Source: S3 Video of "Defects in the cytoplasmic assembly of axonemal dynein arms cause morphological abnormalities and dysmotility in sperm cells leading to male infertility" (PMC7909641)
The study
The authors examine men carrying mutations in genes for factors that help pre-assemble axonemal dynein arms (motor complexes of cilia and flagella) in the cytoplasm. They compare each man's sperm flagella with his respiratory cilia, using high-speed video, immunofluorescence and electron microscopy.

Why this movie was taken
It is part of the high-speed video analysis of respiratory cells from nasal brush biopsies. This one is a ciliated respiratory cell from individual OP-596 II2, who carries two different DNAAF7 (ZMYND10) variants, p.Val16Gly and p.Gln164Profs*19. A healthy control is shown in a separate movie. Single panel, unstained, greyscale transmitted light (looks like phase contrast; the paper does not say). Respiratory cells were filmed at 25 °C with a 40x or 63x setting; which one is not stated. 126 frames; no clock or scale bar is printed, and the frame rate and playback speed are not stated.

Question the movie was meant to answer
What, if anything, do the cilia of this cell do over time?

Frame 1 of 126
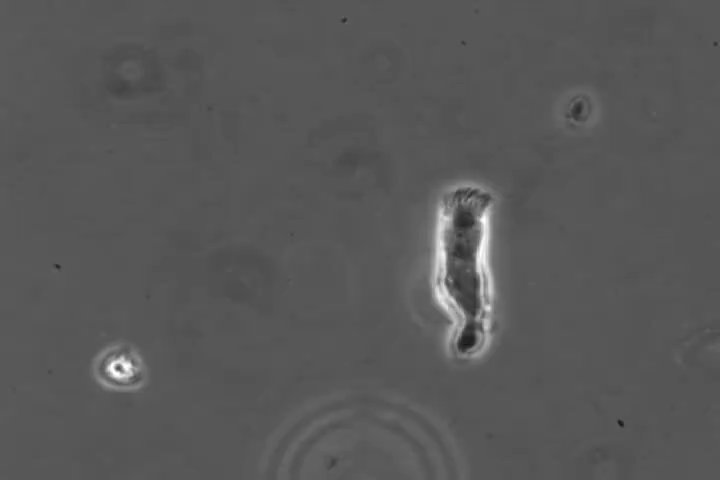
A single columnar cell from the airway lining has come free of its epithelium, keeping its polarity: a tuft of cilia crowns the apical end, and the body narrows to a basal foot that would have anchored it in the tissue. The darker patches inside the body are probably the nucleus and dense cytoplasm, but nothing is stained to confirm this.

Each motile cilium normally contains nine doublet microtubules around a central pair. Outer and inner dynein arms use ATP to slide neighbouring doublets, and the axoneme's linkages turn sliding into bending, so that beating cilia move mucus. The arms are pre-assembled in the cytoplasm. In other work, DNAAF7 (ZMYND10) helps chaperones fold and stabilise dynein heavy chains before export to the cilium. This man carries one missense and one frameshift variant, so the movie tests whether his cilia have enough working motors to beat.

At this moment the cell has built cilia: distinct dark shafts stand on the apex, many leaning and curving the same way. Ciliary growth therefore did not fail outright, as expected, since growth depends on intraflagellar transport rather than axonemal dynein arms. A curved shaft in one frame could be caught mid-stroke or simply be at rest, so motility remains open.

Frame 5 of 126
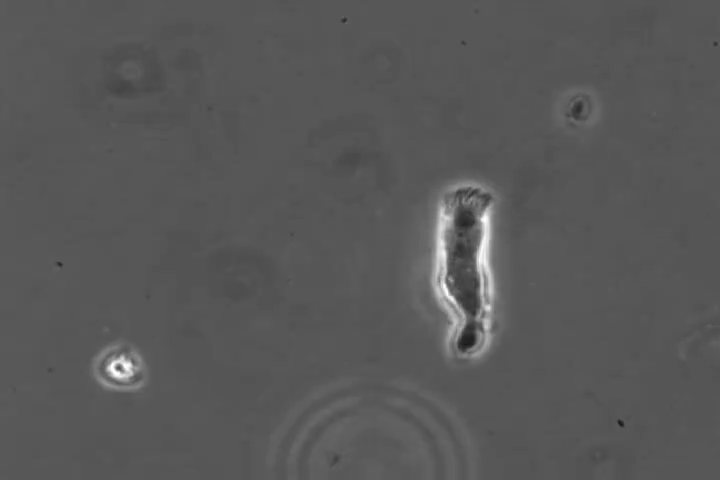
The cilia make no visible stroke over this interval. The shafts keep the same lean and curve in every frame, and neither a bend travelling along a shaft nor a recovery stroke appears. Time is passing, because small particles in the medium and two out-of-focus bodies near the cell all shift together, obliquely toward the apical end. Brownian motion would scatter them, so the fluid itself is probably flowing. The cell's apical half leans very slightly with it, by under a hundredth of the cell's length, while the foot scarcely moves and the tuft rides along unchanged. Fine granules in the cytoplasm change only subtly, which may be thermal jitter or focus.

The curved shafts now look more like resting cilia than cilia caught mid-stroke. This would fit axonemes with too few working dynein arms to slide their doublets, but stillness alone cannot show that arms are missing; a damaged or ATP-depleted cell could also stop beating. With the frame rate unknown, these frames may cover only part of a normal beat cycle, so slow or intermittent beating is not excluded.

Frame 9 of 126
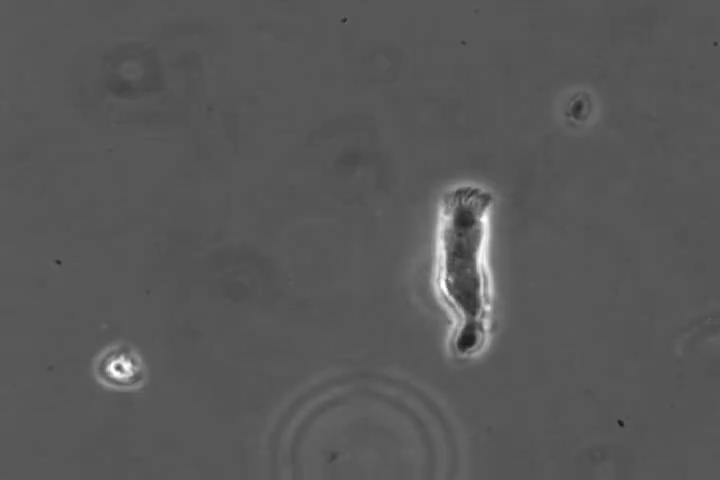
The cilia remain at rest: each shaft that can be resolved keeps the lean and curve it had before, with no travelling bend and no tip sweeping through a stroke. The cell body gives a second, independent clue. In other preparations, a detached airway cell with a beating tuft often rocks or spins, because nothing holds it against the thrust of its own cilia. This cell shifts only minutely and with the fluid, so the tuft is not visibly pushing it, although adhesion to the glass could also hold it in place.

The fluid has begun to turn. The out-of-focus bodies still move toward the apical end, but their sideways motion is now back across the cell's axis, away from the cell's side, and distant specks turn with them. Nothing near the tuft shows a separate stream that the cilia might be driving. The added frames modestly strengthen the case for immotility, while its cause, and the possibility of rare strokes, stay open.

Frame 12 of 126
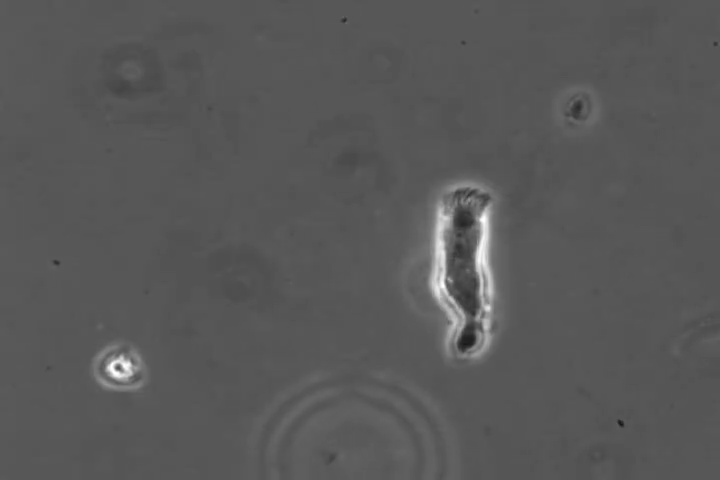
The cilia still do not beat: the shafts keep their shared lean and curve, with no bend running along any of them. The medium, however, is moving. The out-of-focus bodies beside and below the cell and a small particle far from it all shift the same way, across the cell's long axis. Brownian motion would scatter them in different directions, so this is probably a slow bulk flow through the chamber. The tuft is an unlikely source, since the drift also occurs far from it and no cilium strokes.

The cell yields a little to this flow. Its ciliated end leans the same way by less than a hundredth of the cell's length, about a tenth of the large body's shift, while the foot hardly moves. The cell is therefore probably tethered near its base, with its apex fairly free. A cell held this way should still be able to rock if its cilia pushed, so the lack of any extra rocking supports immotility. The main evidence remains the unchanged shafts, and the cause is open.

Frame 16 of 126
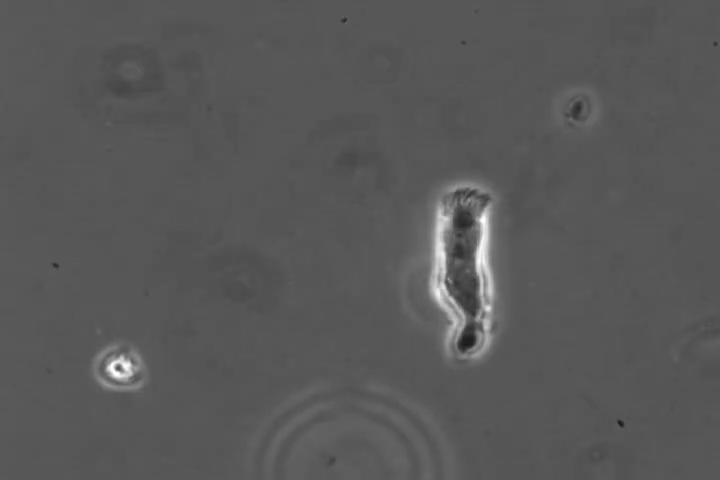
The cilia still do not stroke: the tuft keeps its fringe of leaning, curved shafts, with no bend travelling along any of them, and the cell body holds its position and outline. Fluid outside the cell keeps moving. The large out-of-focus body below the cell shifts sideways and also away from the tuft, parallel to the cell's apical-basal axis, so its drift is now oblique rather than simply across the cell, as described earlier. It is probably still carried by chamber flow or settling, since no cilium moves with it.

Inside the cell, a bright granule near the bend of the body and a dark patch nearer the apex change slightly in appearance. This could be thermal jitter, focus or compression, so it is not good evidence that the cell still makes ATP. Whether these cilia lack working dynein arms or simply lack fuel therefore remains unresolved.

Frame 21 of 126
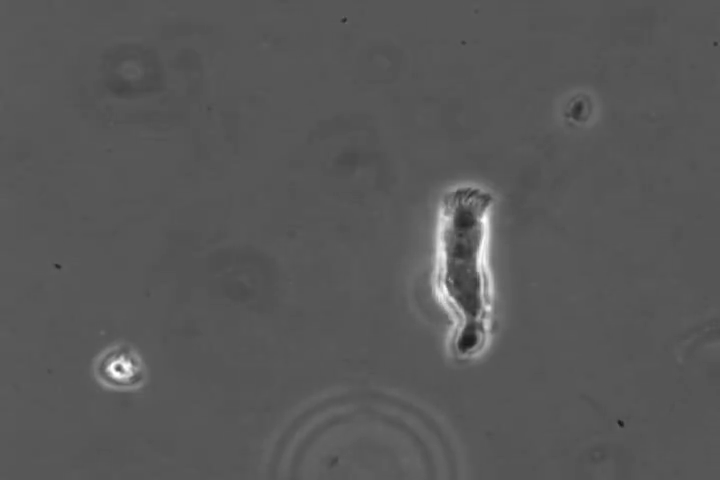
The cilia stay at rest for another interval: the tuft keeps the same combed-over fringe, and no shaft bends, straightens or sweeps. If the dynein arms were driving doublet sliding, bends should form and travel; none is visible, though without a frame rate this cannot exclude slow or occasional strokes.

The fluid has turned back across the cell's long axis. The large out-of-focus body beyond the basal foot, the faint one beside the cell's bend and a distant speck all now move the opposite way from before, toward the cell's side. The faint body slides toward and across the cell without being deflected, so it probably lies at another depth. A shared reversal, far from the tuft as well as near it, suggests chamber flow rather than ciliary pumping.

The cell's ciliated end leans back with the flow by less than a hundredth of the cell's length, and its granules move with it, while the foot moves less. It is probably held loosely near its base rather than firmly stuck, and the granules give no sign of active transport.

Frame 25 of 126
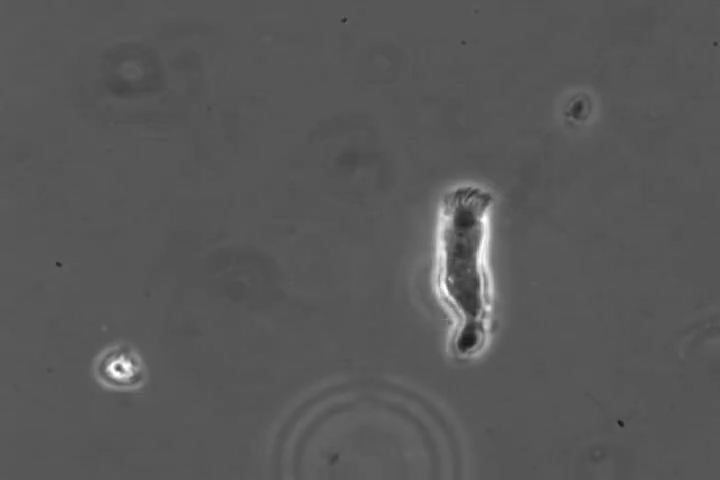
The cilia remain at rest: the tuft keeps the same combed-over fringe, with no shaft bending, straightening or sweeping. The dynein arms, if present, are therefore not producing visible bending.

The surrounding fluid now runs mainly along the cell. The sideways drift of the faint body beside the cell's bend and of the large out-of-focus body beyond the basal foot is dying away, while both move toward the cell's apical end, the reverse of the large body's earlier retreat. Its diffraction rings keep their size, so it is being carried rather than changing depth. Because both bodies and the specks turn together, the flow itself has changed direction, and motionless cilia are an unlikely driver.

The cell follows only minutely, as expected when little of the flow crosses its axis. Its bright granule looks more compact without moving away, probably through focus or compression, so it gives no evidence of transport or of available ATP. Dynein loss and energy failure both remain possible.

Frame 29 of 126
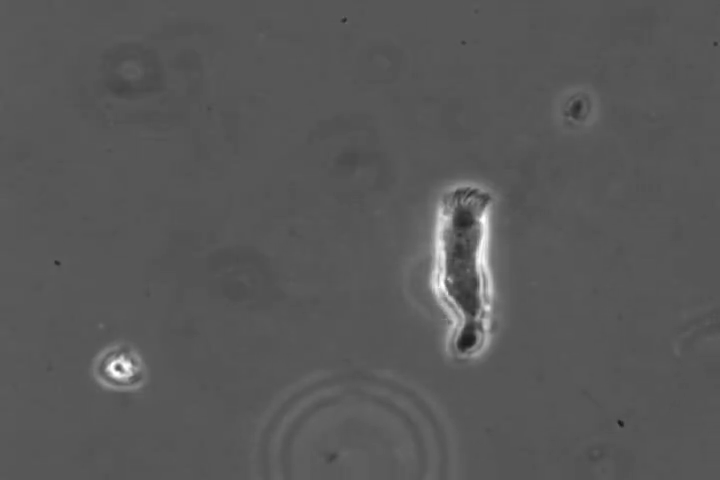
The cilia still perform no stroke: the tuft keeps its combed-over fringe, and no shaft bends, straightens or sweeps. Whatever dynein arms these axonemes contain are not producing a visible bend. The cilia hold their lean while fluid moves around the cell, so they are probably at rest in a stable shape rather than flapping passively.

The flow across the cell's long axis has reversed. The large out-of-focus body beyond the basal foot now slides away from the cell's side with a slight further approach to the foot, and the faint body beside the bend moves outward from behind the cell; before, both were moving inward. This is the second return swing in the same direction, so the fluid is going back and forth rather than streaming steadily.

The cell's ciliated end leans with the flow by less than a hundredth of the cell's length, its granules in step and its foot moving less, so it is still held mainly near the base. Nothing here separates missing motors from lack of ATP.

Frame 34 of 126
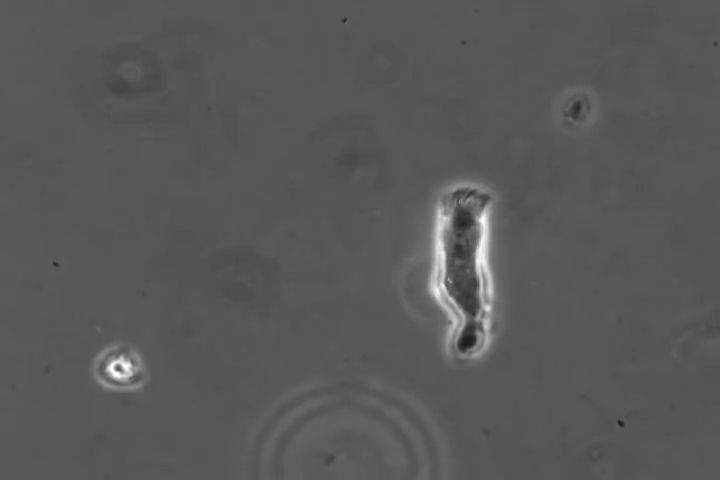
The cilia still make no stroke: the tuft keeps the same combed-over fringe, and no bend forms or travels along any shaft. The dynein arms, if present, are still not sliding the doublets enough to bend these cilia visibly.

The surrounding flow continues across the cell's long axis, bringing the faint body further out from behind the cell and carrying the large out-of-focus body sideways beyond the basal foot. The large body also recedes from the foot by about as much as it slides, ending the approach noted earlier. The faint body makes the same turn, and the large body's rings keep their size, so the fluid is following a curved, looping path rather than carrying one body to another depth. None of these motions follows any action of the tuft.

The cell body and its granules lean slightly further with the flow, while the foot makes no such move, so the cell remains tethered near its base. Missing motors and lack of ATP are still not separable.

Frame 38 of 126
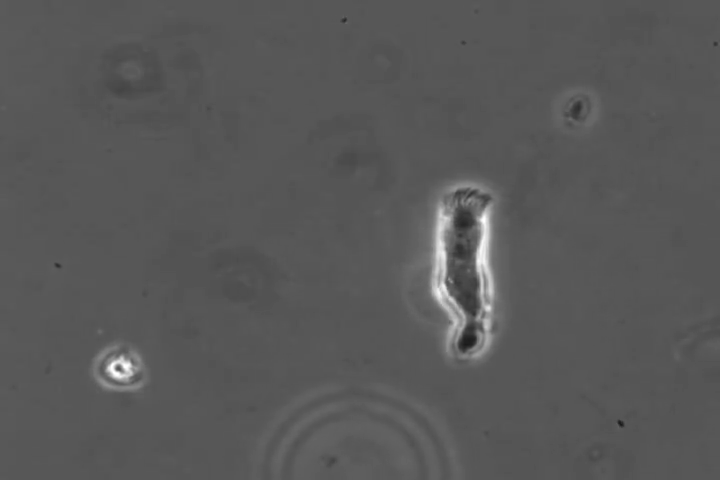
The cilia remain at rest: every resolvable shaft keeps its lean and curve, and no bend starts at the base or travels toward a tip. Any dynein arms in these axonemes are still not sliding the doublets enough to show.

Fluid still moves across the cell, but it has turned back. The large out-of-focus body beyond the basal foot slides toward the cell's side and slightly away from the foot, the faint body beside the bend slips back behind the cell, and a distant speck shifts the same way. This undoes the outward swing of the last two notes. A shared, looping drift this far from a still tuft is probably sloshing of the chamber fluid rather than pumping.

The cell shifts minutely the same way, with granules and cilia in step and the foot moving least, as expected if it is being nudged passively. This adds nothing to choose between missing motors and lack of ATP.

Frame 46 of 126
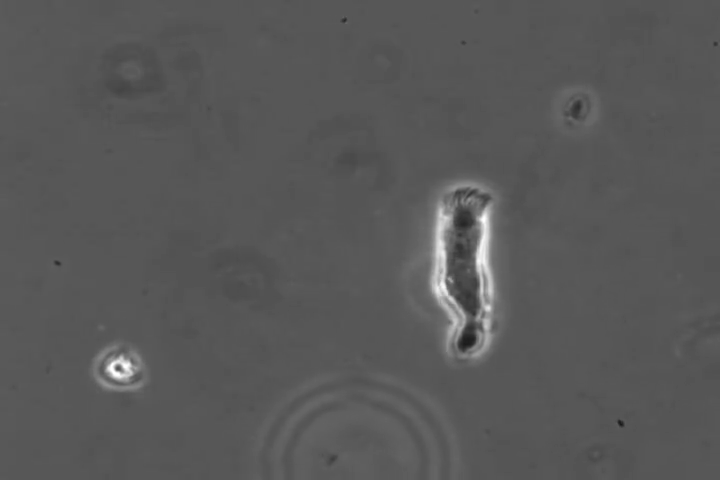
The cilia still make no stroke: the tuft keeps its combed-over fringe, and no bend forms or travels along a shaft. Any dynein arms present are still not bending these axonemes visibly.

The fluid passes through another turn. The large out-of-focus body beyond the basal foot first slides further toward the cell's side, then turns near frame 42 and swings back to where it was, approaching the foot throughout. The faint body beside the bend does the same. The interval therefore ends with a net drift toward the cell's apical end that hides a sideways swing. Motion toward the apex might suggest the tuft is drawing fluid past the cell, but motionless cilia cannot pump, and distant specks share the movement.

The cell and its granules lean over and back minutely with the swing, finishing almost where they began, which supports a passive cell held near its base. Missing motors and lack of ATP remain unresolved.

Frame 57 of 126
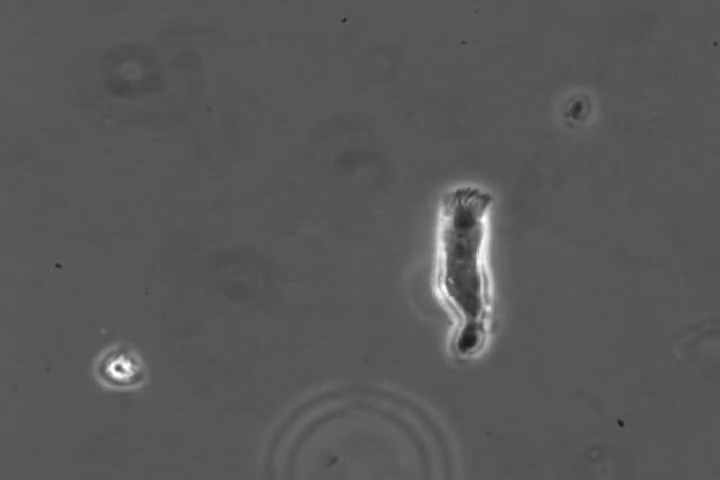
The cilia remain at rest through this longer interval: the tuft keeps its combed-over fringe, and no shaft straightens, sweeps or carries a bend. Any dynein arms present are still not producing visible bending.

The fluid makes another full turn. The large out-of-focus body beyond the basal foot slides away from the cell's side until about frame 51, then swings back toward it while receding from the foot. The faint body beside the bend emerges and tucks in again with the same timing, and a distant speck follows. A beating tuft would be expected to push fluid in a consistent direction; back-and-forth drift shared by distant objects fits sloshing of the chamber fluid better.

The cell's ciliated end sways out and back with the flow by less than a hundredth of the cell's length, its foot moving less, so it is tethered near the base and its apex yields passively. Lack of working motors and lack of ATP remain unseparated.

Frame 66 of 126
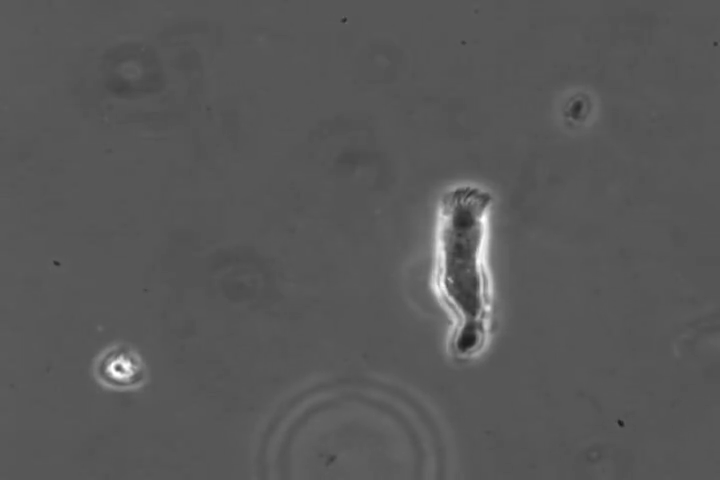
The cilia stay at rest through another turn of the fluid: the tuft keeps its combed-over fringe, and no shaft bends, straightens or sweeps. Any dynein arms present are still not producing a visible bend.

The large out-of-focus body beyond the basal foot first slides toward the cell's side of the field, then reverses near frame 61 and drifts back past its starting point while edging toward the cell's apical end. The faint body beside the bend follows the same sequence, slipping in and then further out from behind the cell. The swing is now clearly rhythmic: the same turn came near frames 5, 24, 42 and 61, about every 18 to 19 frames. This suggests sloshing of the chamber fluid, perhaps from vibration or pressure, rather than steady convection. Cilia outside the field are another possible source, but this tuft shows no stroke to match the rhythm.

The cell sways minutely in time with the fluid, its granules in step, consistent with a passive, tethered body. Missing motors and lack of ATP remain unseparated.

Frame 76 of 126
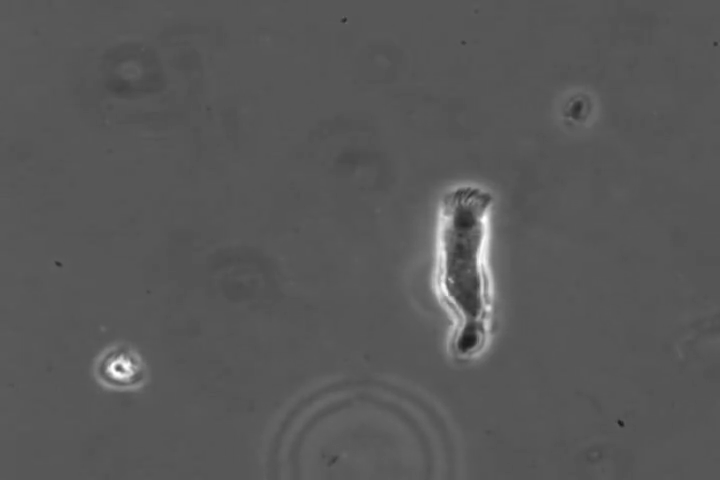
The cilia remain at rest: the tuft keeps its combed-over fringe, and no shaft straightens, sweeps or carries a bend. Any dynein arms present are still not bending these axonemes visibly.

The fluid reverses once more. The large out-of-focus body beyond the basal foot first slips slightly away from the cell's side, then drifts back past its starting point, its near edge ending slightly further from the foot. The faint body beside the bend finishes a little closer in, and distant specks shift the same way, which again suggests sloshing in the chamber.

The shafts keep one lean whichever way the fluid moves, so this slow flow is unlikely to be what combs them over. The lean is more probably a resting shape, perhaps set by how the cilia are rooted in the apex. The cell moves at most minutely, granules and tuft together. Missing motors and lack of ATP remain unseparated.

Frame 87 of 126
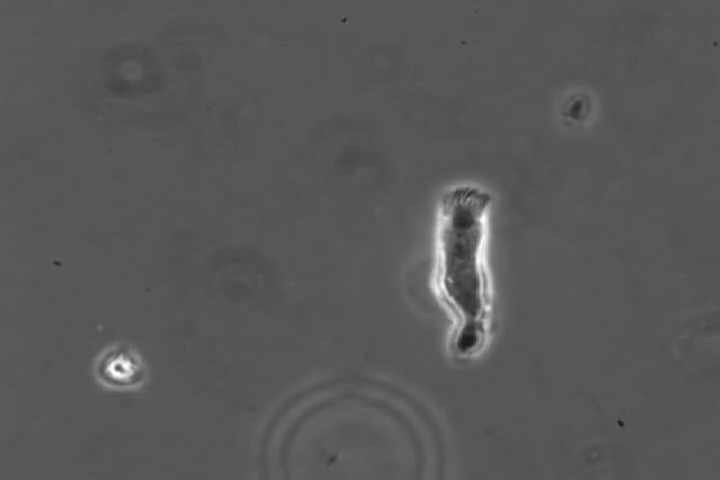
The cilia still make no stroke: the tuft keeps its combed-over fringe, and no bend forms or travels along a shaft. Any dynein arms present are still not bending these axonemes visibly.

The chamber fluid sloshes through another reversal. The large out-of-focus body beyond the basal foot first slips toward the cell's side of the field and slightly away from the tuft, then drifts back past its starting point, edging toward the apical end. The faint body beside the bend follows the same order, tucking in and then emerging further. This repeats the swing seen before frame 66, and the still tuft can be neither its source nor its pacemaker.

The cell's body shifts minutely in the same final direction, its foot less so, perhaps because it is held near the base. The paired bright granules keep their place, showing no sign of transport. Missing motors and lack of ATP remain unseparated.

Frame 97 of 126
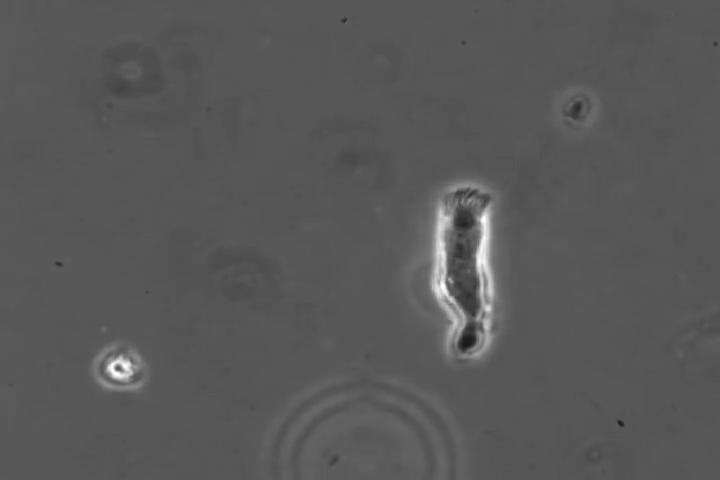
The cilia remain at rest: the tuft keeps its combed-over fringe, with no shaft straightening, sweeping or carrying a bend. Any dynein arms present are still not bending these axonemes visibly.

The chamber fluid nearly stalls at first, then swings back. The large out-of-focus body beyond the basal foot barely moves early on, then slides toward the cell's side of the field while receding slightly from the foot. The faint body beside the bend tucks back toward the cell over the same later frames, and distant specks follow by smaller amounts. The flow thus turns without any action by the tuft.

The cell body shifts back minutely the same way, its paired granules in step, undoing the slight displacement in the last note. It is probably loosely tethered and nudged by the fluid, with no active movement of its own. Missing motors and lack of ATP remain unseparated.

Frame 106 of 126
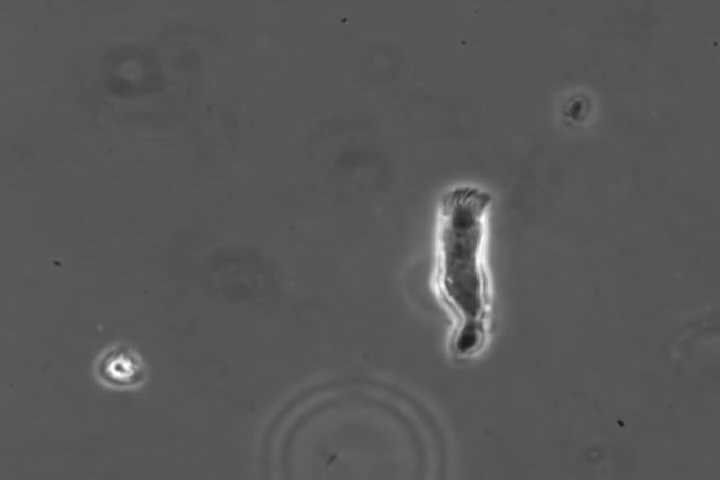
The cilia remain at rest: the tuft keeps its combed-over fringe, and no shaft straightens, sweeps or carries a bend. Any dynein arms present are still not bending these axonemes visibly.

The chamber fluid has reversed again. The large out-of-focus body beyond the basal foot drifts away from the cell's side, with its near edge ending slightly closer to the foot, while the faint body beside the bend emerges further. Distant specks move the same way by smaller amounts, so objects probably lie at different depths in a shared flow that the still tuft does not drive.

The cell shifts minutely with this flow, its paired granules in step and its foot moving least, as after the similar swing before frame 87. That repeat supports a passive cell held mainly near its base. The bend's edge appears to move more than the granules, but the faint body's diffraction fringe overlaps it, so this is weak evidence of shape change. Missing motors and lack of ATP remain unseparated.

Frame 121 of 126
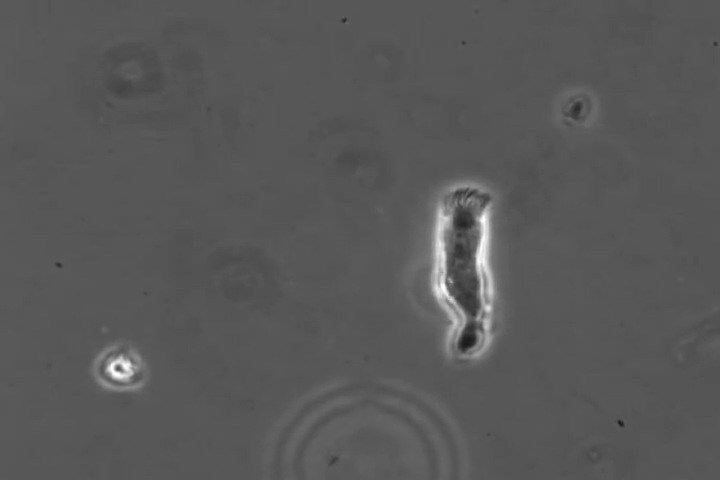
The cilia still perform no stroke: the tuft keeps its combed-over fringe, and no shaft straightens, sweeps or carries a bend. This near-complete record therefore shows a cell that built cilia but never visibly bends them, as expected if too few working dynein arms reach the axonemes. It is one cell at an unknown frame rate, and lack of ATP would look the same. Immunofluorescence or electron microscopy of the arms could help tell these apart.

The chamber fluid nearly stalls, then swings back as it did before frame 97: the large out-of-focus body beyond the basal foot slides toward the cell's side of the field and recedes from the foot, while the faint body tucks in at the bend. The cell and its paired granules shift minutely the same way. Brightness along the bend's edge changes as the faint body's fringe moves across it, so the apparent shape change there was probably optical.

